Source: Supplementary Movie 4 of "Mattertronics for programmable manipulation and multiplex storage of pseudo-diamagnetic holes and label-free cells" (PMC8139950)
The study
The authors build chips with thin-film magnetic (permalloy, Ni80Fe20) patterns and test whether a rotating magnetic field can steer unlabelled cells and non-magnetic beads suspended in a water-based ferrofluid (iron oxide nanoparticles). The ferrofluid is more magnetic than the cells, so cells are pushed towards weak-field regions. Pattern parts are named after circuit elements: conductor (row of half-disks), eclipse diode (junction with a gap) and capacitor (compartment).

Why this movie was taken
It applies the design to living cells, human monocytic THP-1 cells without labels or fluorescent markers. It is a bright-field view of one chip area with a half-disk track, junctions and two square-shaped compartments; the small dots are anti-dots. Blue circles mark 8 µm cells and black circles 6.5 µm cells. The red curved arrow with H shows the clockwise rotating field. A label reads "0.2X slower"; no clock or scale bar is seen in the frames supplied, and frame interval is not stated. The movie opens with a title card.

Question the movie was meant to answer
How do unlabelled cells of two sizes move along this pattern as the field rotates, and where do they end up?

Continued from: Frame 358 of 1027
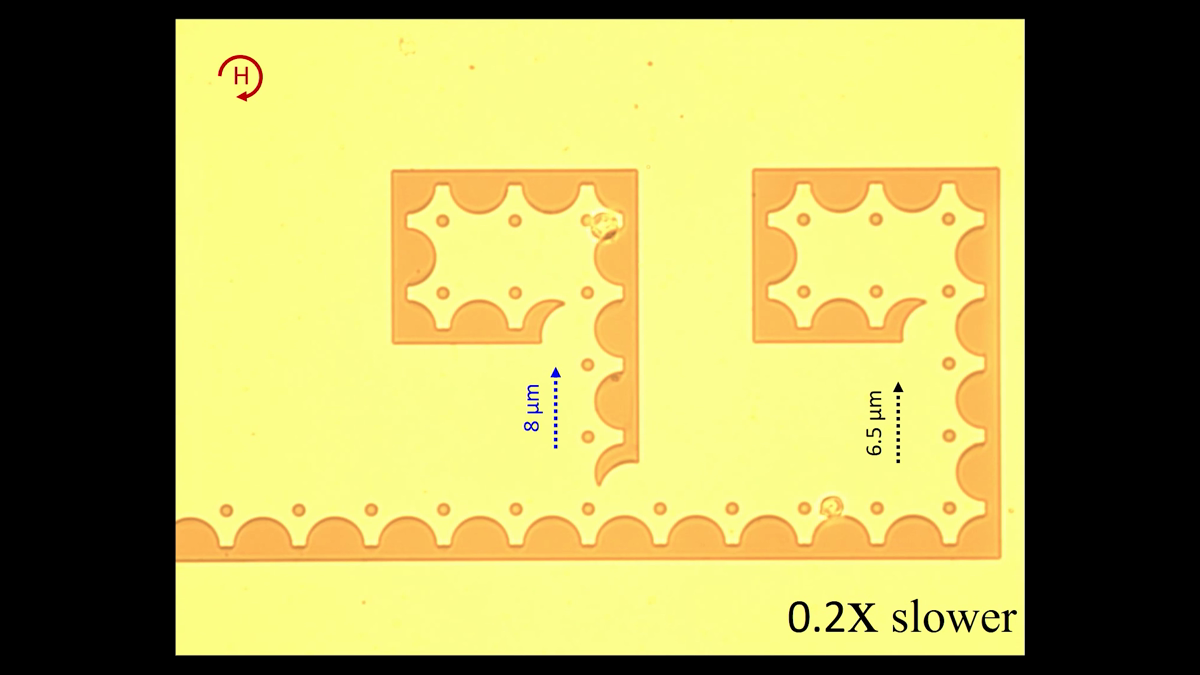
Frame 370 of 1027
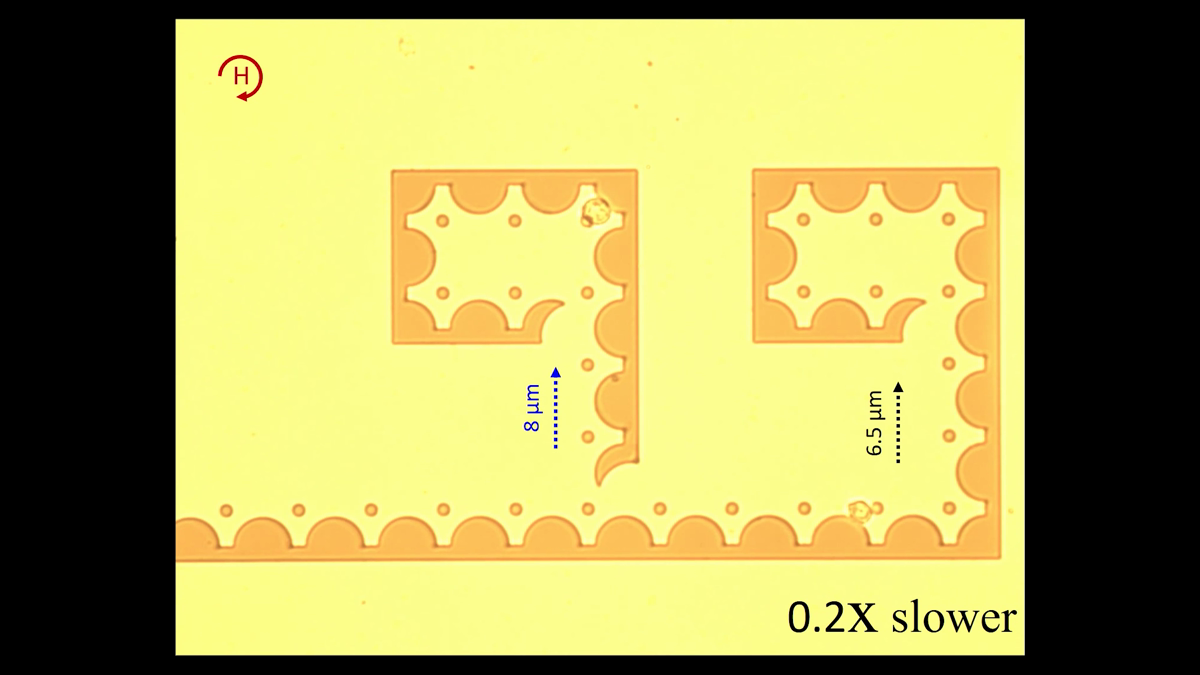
The 8 µm THP-1 cell is turning the inner corner of the near compartment. It moves slightly into the gap at the end of one wall, pauses, then slips past the outer side of the anti-dot towards the first gap of the adjoining wall. This bend in its path follows the pattern's edge, so the weak-field site is probably being handed from one row to the perpendicular one as the field turns. The cell is heading further from the entrance, but has not yet returned to the tip.

The 6.5 µm cell crosses its crown and descends to the next anti-dot, about two-fifths of a period. The larger cell covers less ground, probably because of the corner geometry. Both slow and then move together, consistent with a shared drive, though uneven video sampling could exaggerate this.

The smaller cell's point faces backward at this crown, the opposite of the crown before, so the cell has again turned half round in one step. It does so steadily, which fits a cell spun by its surroundings better than one steering itself.

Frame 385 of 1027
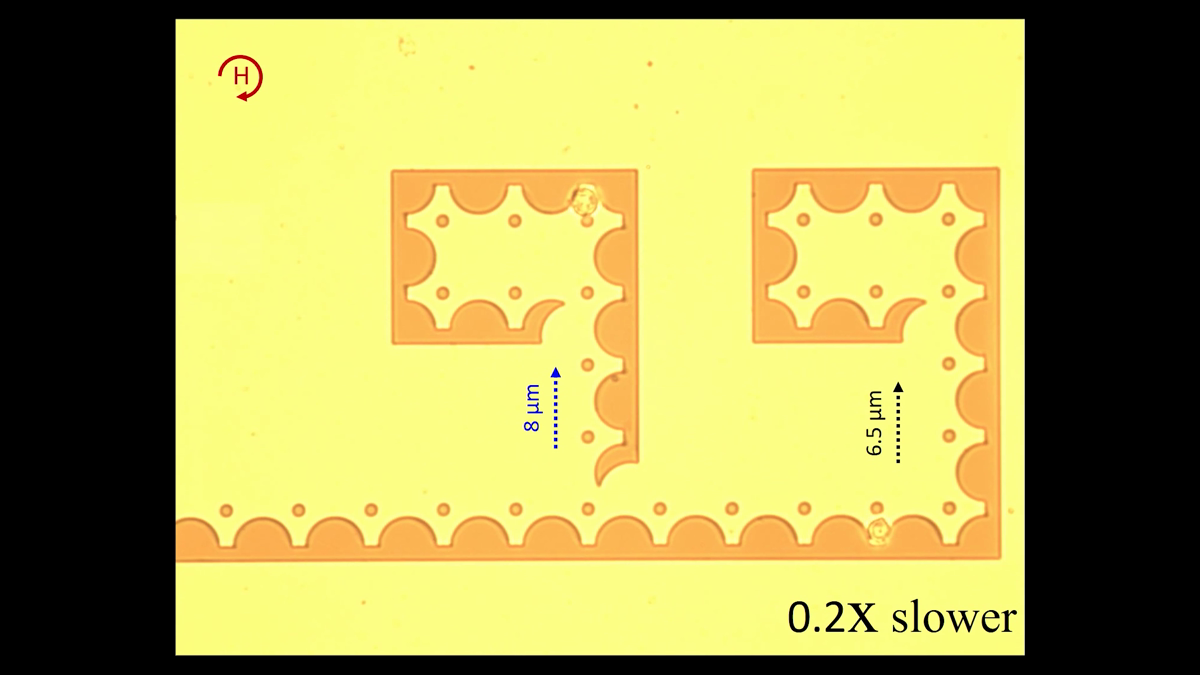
The handover at the near compartment's inner corner is now complete. The 8 µm THP-1 cell slips past the anti-dot into the first gap of the adjoining wall, then dwells there and edges slightly back out towards the next half-disk. It is held on the new row, which supports the suggestion that its weak-field site passed from one wall to the next.

The 6.5 µm cell drops past its anti-dot into a track gap and nearly stops, with one half-disk left before the corner leading to the far compartment. Both cells move early and then dwell together, so the offset seen on perpendicular rows has gone. The larger cell's wall now runs parallel to the track but faces the opposite way. If the landscape depends on the field's axis and not its sign, as expected for soft permalloy, such rows should be in phase; without the field angle, this remains a guess.

Both cells stay rounded and unspread. The larger has yet to meet the exit tip from inside.

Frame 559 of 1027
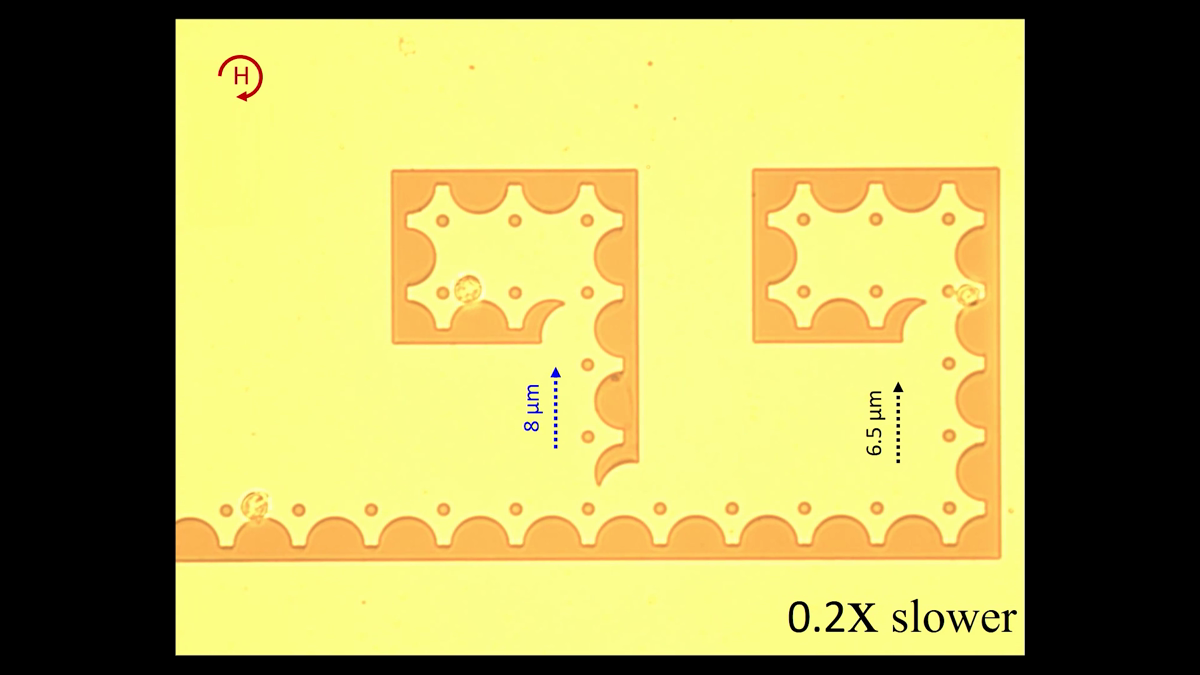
The 8 µm THP-1 cell has been carried most of the way round the near compartment in about four steps and is now being driven back towards its exit. The cell passes two inner corners, dwells deep in the first gap of the entrance-side wall, then climbs onto the last half-disk before the tip from inside. It is still confined, but the decisive retention test is only about one step away.

The 6.5 µm cell has rounded the track's corner and reached the far compartment. It leaves its gap, lingers on the crown opposite the entrance tip, then slips into the doorway's corner gap. Its row is continuous with the track, so arrival here needed no second gap crossing.

A third rounded cell, about as large as the 8 µm cell, enters along the track and advances about one period. These two larger cells dwell and climb together on parallel rows while the smaller is on its crown, so perpendicular rows remain half a step apart after both earlier cells have rounded corners. The newcomer will probably repeat the size test at the first junction.

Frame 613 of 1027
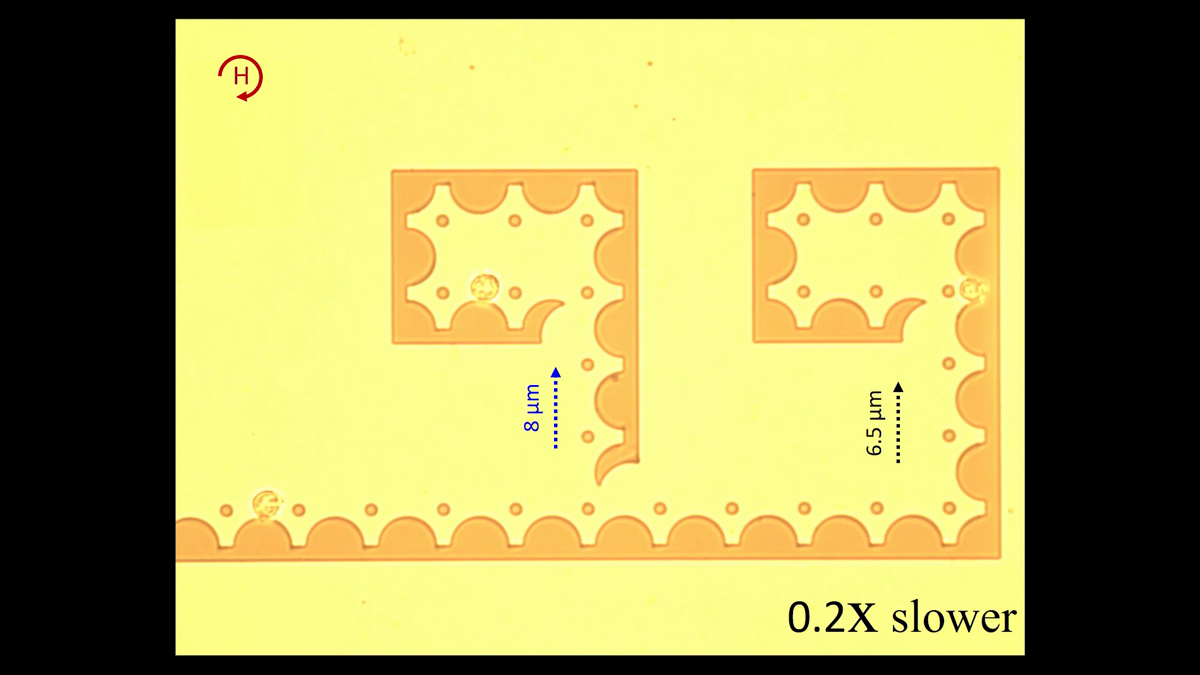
The two larger THP-1 cells are now being carried over their crowns in step, while the 6.5 µm cell settles about a twelfth of a period deeper into the corner gap inside the far compartment. The authors' circle confirms the newcomer as a second 8 µm cell. It and the first 8 µm cell each advance roughly a sixth to a fifth of a period, on parallel rows far apart, so the offset between perpendicular rows still holds. Their weak-field sites are probably sliding along the half-disk edges while the smaller cell's site lies deep in its gap.

All three cells stand still while circled, probably a playback pause. Both "Stored" labels come before the retention test: the first 8 µm cell is just past the crown of the last half-disk before the exit tip, and the 6.5 µm cell has only just entered.

The smaller cell's point now faces the wall, the direction expected if its steady clockwise turning, a half turn per step, has continued round the corner. All three cells remain unspread.

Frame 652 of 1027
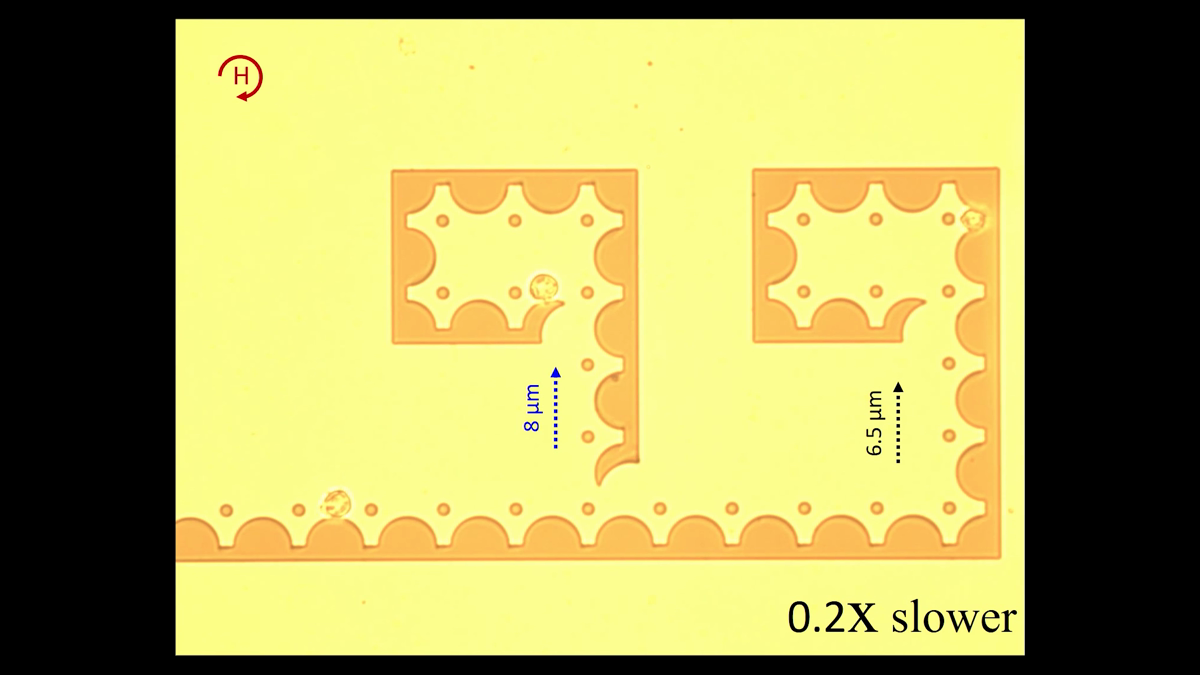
The first 8 µm THP-1 cell has now been brought onto the exit tip of the near compartment, so its retention test is beginning. The cell sinks from its crown into the last gap, then climbs the curved inner edge and stops just short of the tip's point, facing the opening. It is still inside, and the next steps should show whether it rejoins the inner wall opposite or slips out. The tip is probably handing it across to that wall's weak-field site.

The second 8 µm cell makes almost the same descent and climb on the track, ending near the next crown. The 6.5 µm cell leaves its doorway gap, rounds a crown while both larger cells are in gaps, and enters the compartment's inner corner. The half-step offset therefore holds with three cells. The smaller cell's "storage" is again onward circulation, so its earlier stillness was not trapping. None visibly spreads or sticks, consistent with passive carriage.

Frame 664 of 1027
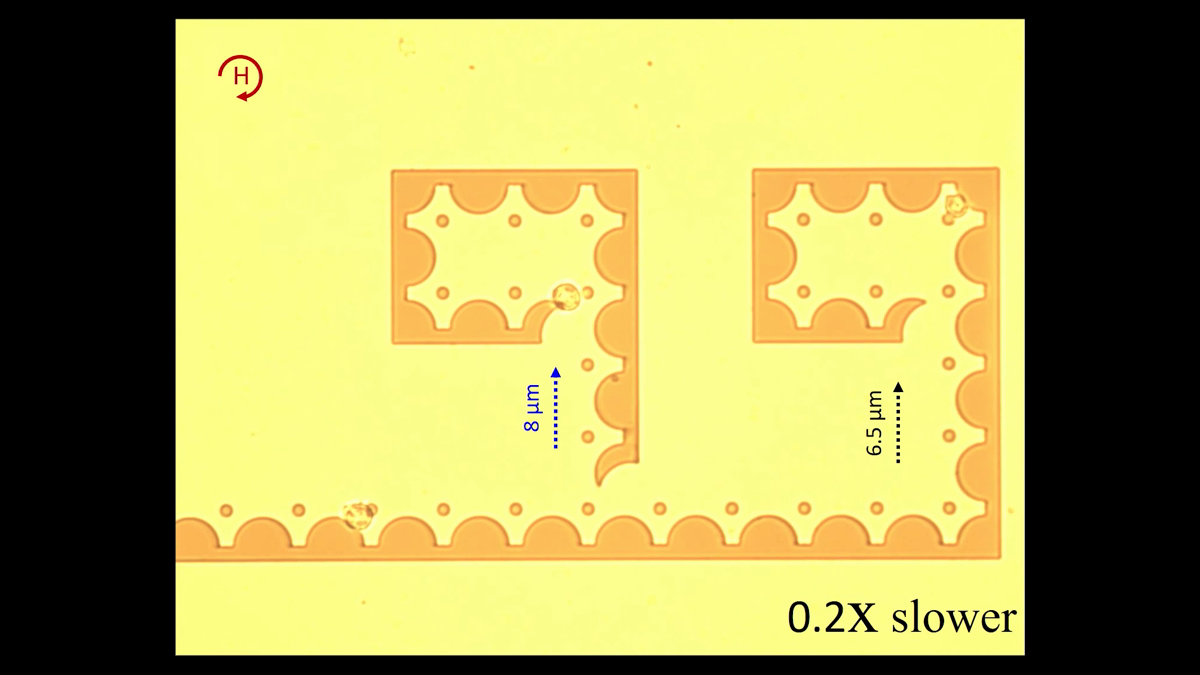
The first 8 µm THP-1 cell is now at the critical point of its retention test. It has slid along the inner edge onto the very point of the exit tip and bent slightly towards the opening, so that its body bridges the space between the tip and the doorway anti-dot. The cell is probably between its site on the tip and the one on the opposite wall. It has neither crossed nor slipped round the tip's outer side, so retention remains undecided.

The second 8 µm cell makes a nearly identical advance on the track, about a third of a period, passing its crown towards the next anti-dot. The 6.5 µm cell slips past the outer side of the far compartment's corner anti-dot, repeating the larger cell's earlier route, so the corner handover appears to work for both sizes. All three move most in the middle of the interval; the corner probably narrows the usual offset, though uneven video sampling could contribute. None flattens or spreads.

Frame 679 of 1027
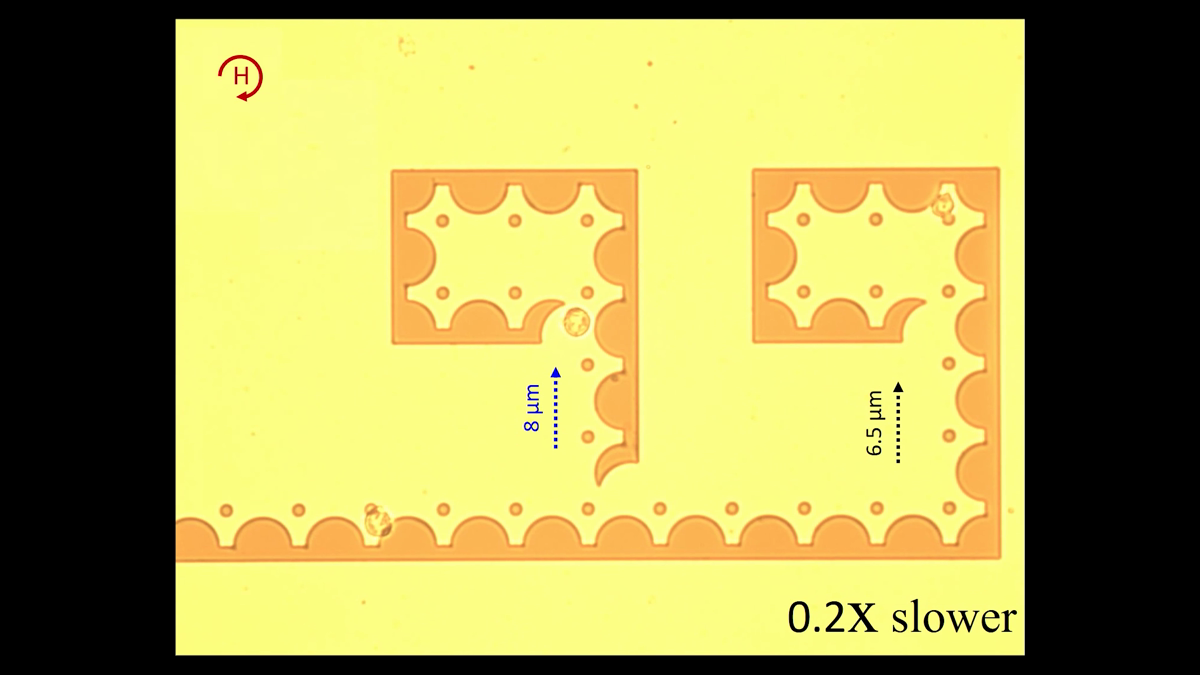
The first 8 µm THP-1 cell has left the exit tip and been drawn down into the doorway of the near compartment, nearly touching the crown of the branch's last half-disk. It slips round the point while the other cells dwell in their gaps, then slows facing that crown, where it paused on its way in. The half-disk's weak-field site has probably taken over from the tip; if so, the cell should be carried back through the corner gap. It is in the opening, so recapture is likely but unproven. Its fainter halo probably reflects a change in height off the permalloy edge, not a change in the cell.

The second 8 µm cell drops into its track gap, dwells, then starts to climb out. The 6.5 µm cell does the same in the first gap of the far compartment's adjoining wall, in phase on a parallel row that faces the opposite way. This supports the earlier guess that the field's axis, not its sign, matters. All three remain unspread.

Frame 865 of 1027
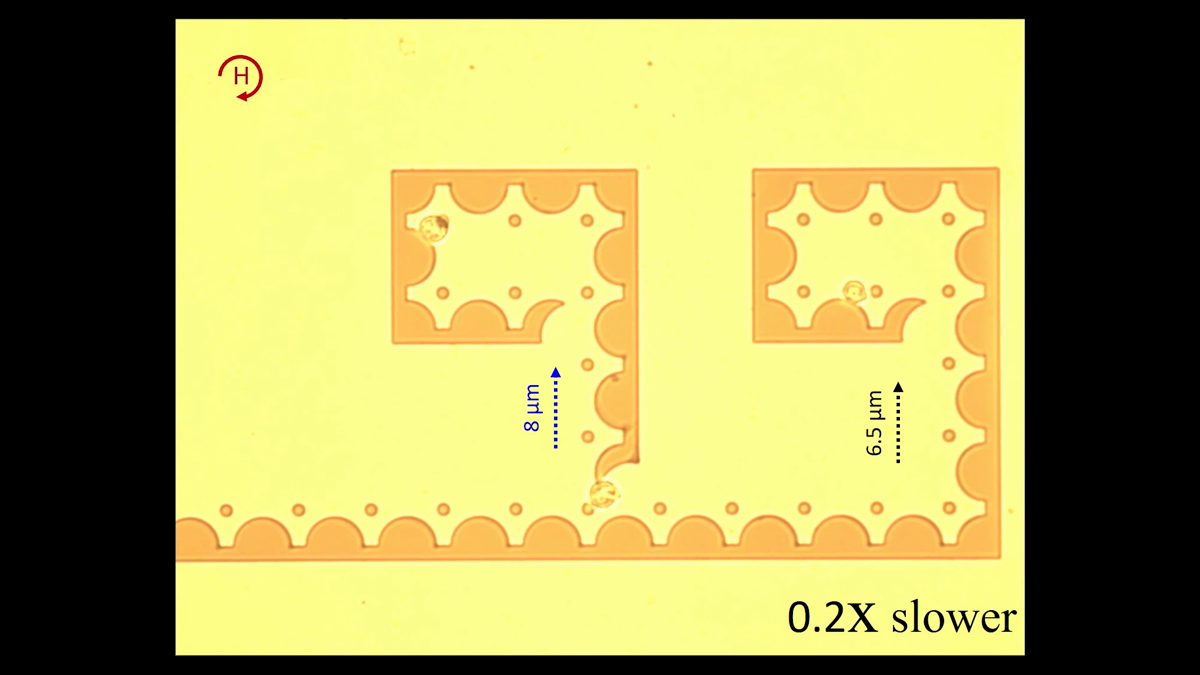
The first 8 µm THP-1 cell has passed its retention test. From the doorway it rises onto the inner side of the last half-disk's crown, enters the corner gap within about half a step and circles on, past two more walls' worth of half-disks, to the far inner corner. It stays inside throughout.

The second 8 µm cell steps along the track to the junction but does not cross at its first attempt. It climbs from the gap to the crown beneath the branch tip and nears the tip, as the first cell did, but then drops back into the same gap. It dwells, climbs again and ends at the tip's point, so one step of about 41 frames yields no net advance while the other two cells each advance about a period. It is moving, so it is not stuck down; probably the tip and track sites compete for it. An 8 µm body near the tip is therefore not always captured at once.

The 6.5 µm cell has circulated to the far compartment's exit-side wall, about one gap short of the tip, so its own retention is untested. All three dwell together on parallel rows, in step, and remain unspread.

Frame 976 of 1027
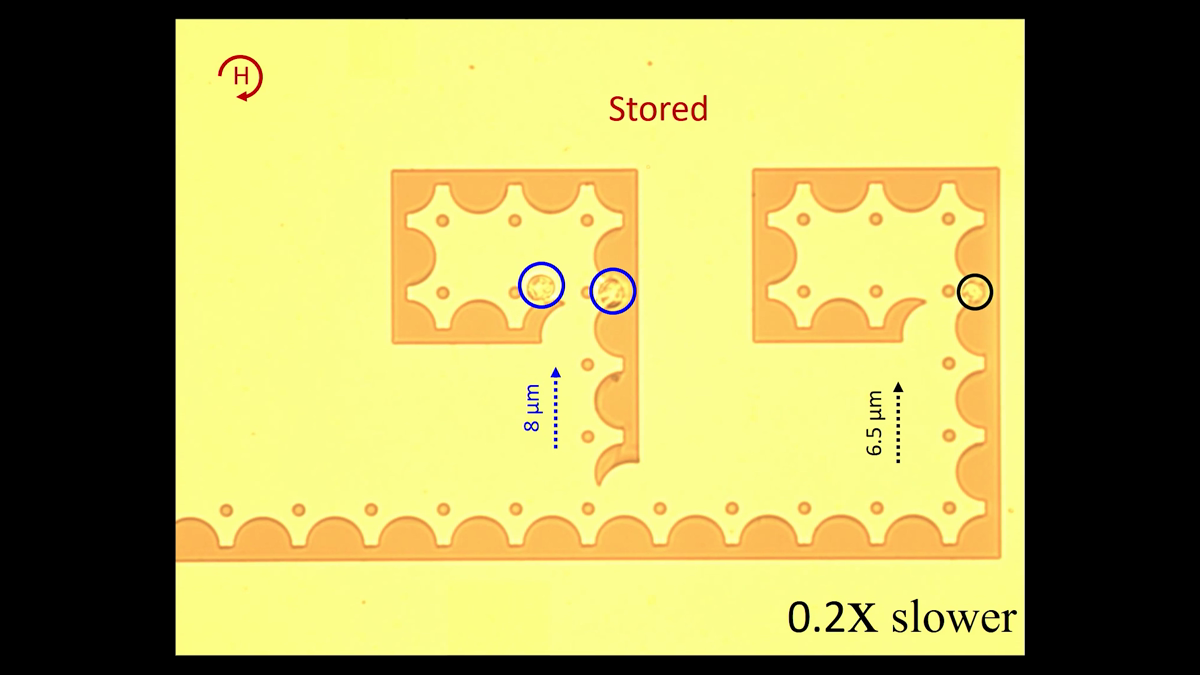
The 6.5 µm THP-1 cell has now passed its retention test. It sinks into the last gap, climbs the inner edge of the exit tip, slips round the point into the far compartment's doorway and lingers at the crown opposite, then enters the corner gap just inside. The second 8 µm cell crosses the junction at its second attempt: it slips round the outer side of the branch tip, steps through both branch gaps, climbs onto the last crown and enters the near compartment's corner gap. Cells arriving from the tip and from the branch thus merge onto equivalent sites in step, which supports the earlier idea that the half-disk takes over from the tip.

The first 8 µm cell, half a step out of phase with them, passes through the entrance-side wall's gaps and climbs onto the exit tip's inner edge for another retention test. The near compartment now holds two cells about one period apart, apparently without contact or visible spreading. The second cell's hesitation at the junction was delay, not rejection. All three match their assigned compartments, though three cells cannot establish sorting efficiency.

